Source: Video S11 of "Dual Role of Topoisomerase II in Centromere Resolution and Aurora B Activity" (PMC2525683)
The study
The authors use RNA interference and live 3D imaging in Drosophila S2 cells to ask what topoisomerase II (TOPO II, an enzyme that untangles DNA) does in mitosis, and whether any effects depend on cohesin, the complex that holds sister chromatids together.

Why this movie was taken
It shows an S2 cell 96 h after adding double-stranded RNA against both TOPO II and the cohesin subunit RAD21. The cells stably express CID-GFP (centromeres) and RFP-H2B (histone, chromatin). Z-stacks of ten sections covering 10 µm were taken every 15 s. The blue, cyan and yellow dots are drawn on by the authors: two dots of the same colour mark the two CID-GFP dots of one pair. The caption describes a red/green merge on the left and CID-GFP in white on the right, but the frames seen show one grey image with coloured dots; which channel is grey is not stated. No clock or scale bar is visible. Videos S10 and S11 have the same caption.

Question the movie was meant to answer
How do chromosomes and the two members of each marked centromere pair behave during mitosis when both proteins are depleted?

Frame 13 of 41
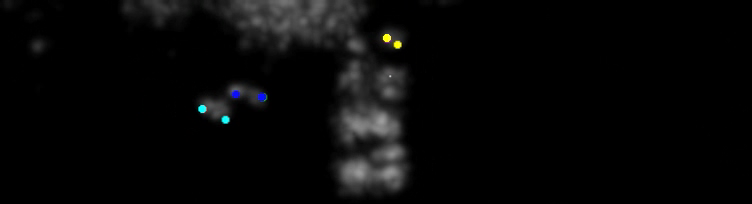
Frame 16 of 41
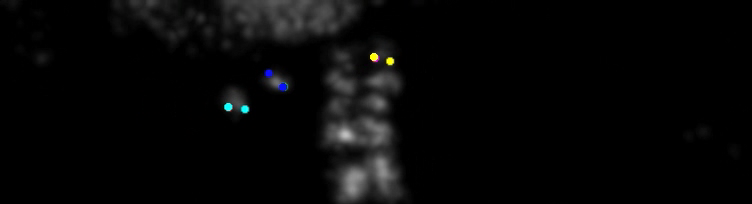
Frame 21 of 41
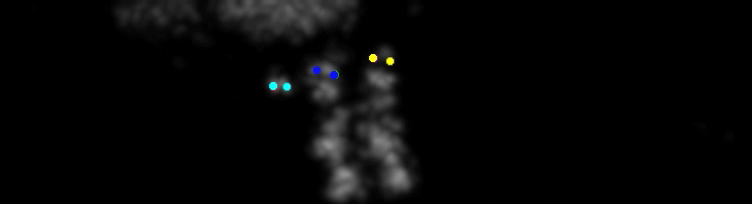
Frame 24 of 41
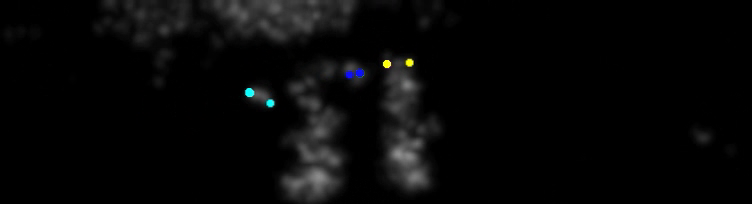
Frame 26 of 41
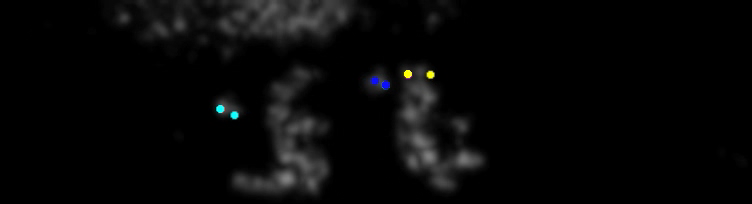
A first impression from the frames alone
Blue and cyan behave toward each other like the two sides of one bioriented chromosome, so the marked pairing may hide a normal 2:2 split. Seen: the four dots start as one compact cluster with blue beside cyan, across the path to the plate. From about frame 11 blue and cyan draw apart along the spindle axis. Judged by eye from dot positions, their axial separation then stays close to the spacing of the two centromere rows (frames 13-22). It grows in step with the rows as anaphase begins (frames 22-24), and the two end at opposite poles. From frame 22 to 26 blue and cyan move in opposite directions by roughly equal amounts. Notes 0 and 4 add, from Video S10, that they share one chromatin body whose arms reach the plate while cyan faces the near pole. Inference: this is how a late-bioriented chromosome, or two adjacent ones, would divide. Blue could be one sister set and cyan the other, with the two dots of each colour marking either two chromosomes or one lobed centromere. My notes treated blue and cyan as separate chromosomes that each failed to split and did not test this pairing. If it holds, these two pairs are not evidence for nondisjunction or for a link surviving codepletion. The rival reading is two linked chromosomes, each with both sisters facing one pole.

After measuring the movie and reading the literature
Marked centromere pairs may be one chromosome's halves
In one fly cell treated to remove topoisomerase II and cohesin, two centromere "pairs" shown as failing to split share one chromatin body, stretch apart like the two sides of a chromosome and go to opposite poles, but the movie cannot tell whether they are one chromosome or two.

The deciding tests could not be run: there is no sister-specific tag, no raw z-stack and no brightness standard for a single sister centromere. What follows concerns one unit in one cell.

Two marked centromere "pairs", blue and cyan, begin together between the left pole and the plate and end in opposite daughters. The paper uses this cell (Figure 5C, Videos S10/S11) to argue that sisters fail to separate without topoisomerase II even when cohesin is also depleted. Are blue and cyan two chromosomes, or two sides of one?

The motion is real. In S11 their axial distance goes from near zero in frames 4-6 to about 35 px by frame 13, stays at 36-48 px in frames 15-22, then reaches 153 px by frame 26, with blue and cyan moving +49 and -57 px. Video S10 is the same cell without dots. There the separation is 12-33% wider than the row gap in frames 13-17, then follows it as the rows part: 23/22, 21/24, 26/28, 26/34, 39/47, 52/54 px in frames 19-24. Blue is just outside the left row at onset and crosses to the right-hand group. A late bioriented chromosome would do this (inference).

Chromatin gives weaker help. Blue and cyan lie on one red body carrying about 7-9% of the red and CID signal. Cyan is 0.75-1.22 times a typical CID spot. Both values are neutral. With 22-33 anaphase spots, they fit one chromosome if each spot is one sister, and two chromosomes if each spot is an unsplit pair.

Several findings go against a simple one-chromosome reading. The separation exceeds the rows in metaphase. Cyan shows a weak second lobe in S10 frames 10-11. The authors marked two dots per colour in every section. No other movie gives a clean repeat (0 of 4); S4 has an ambiguous parallel, and control pairs split dot from dot.

Figure S1 offers a middle case: diplochromosomes, with four centromere-region signals, after topoisomerase II loss. One facing both poles would put two dots each way. Such chromosomes are known to divide in Drosophila (PMC4898934).

I put one late-bioriented unit at about 50%, the four-chromatid version at 22%, and the authors' two linked chromosomes at 35%. The observation is confirmed. A hidden normal split is possible, not shown. The blue and cyan pairs alone are therefore weak evidence for nondisjunction. The yellow pair, whose dots both reach the right pole, and the other recorded codepleted cells (12 in all) were not tested here, so the paper's general claim is untouched.

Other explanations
1. Authors' reading: two chromosomes, each with both sisters toward one pole, linked or entangled until anaphase (about 35%). For: dots placed by the authors in each z-section; syntelic attachment reported after TOPO II RNAi (Figure 3, read as text only); the same share of signal if the genome is strongly multiplied. Against: needs two chromosomes in one body, under tension near the row gap. 
2. Two neighbouring, unlinked chromosomes separating by independent pulls (about 8%). Against: contact and joint congression up to frame 22.
3. Artefact of dots, drift or dropped frames (about 5%). Against: dot-free S10 shows the two spots separating; drift cancels in differences; frames are dropped between S10 and S11 but order is kept.
4. Other mislabelling (about 2%).

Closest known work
Nearest opened: PMC2525683 (source, keyword passages): same cell, read as two nondisjoined pairs; diplochromosomes reported but not considered for this cell in the passages read. PMC4898934 (opened by keyword): Drosophila diplochromosomes with four joined centromeres reach metaphase and divide, often with lagging or 3:1 splits; it differs in cause (fzr-induced reduplication) and has no TOPO II or RAD21 loss. What is left as new is only the measured blue-cyan relation in this one cell and the alternative pairing. PMC5751350 (opened by keyword): review, metaphase TOPO II inactivation in fly embryos gives minor errors; no such pair test. PMC1820851 (search opening only): human centromeres stay together without Rad21 before anaphase.

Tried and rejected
Spot elongation as a test for two dots was uninformative: the first version had a registration offset (peaks at the search edge), corrected with a fixed offset and scale in a check. Row fits that failed were not used (S11 frames 24, 25, 27, 28; S10 frames 28, 29, 31). Brightness and signal share were first taken as support for one chromosome; they are neutral, because both readings predict them at different ploidies. S4 was first counted as a partial repeat; it is now not counted, because its partner is ambiguous. Spot counts in S1 and S10 used different minimum distances, so the twofold difference is a hint only.

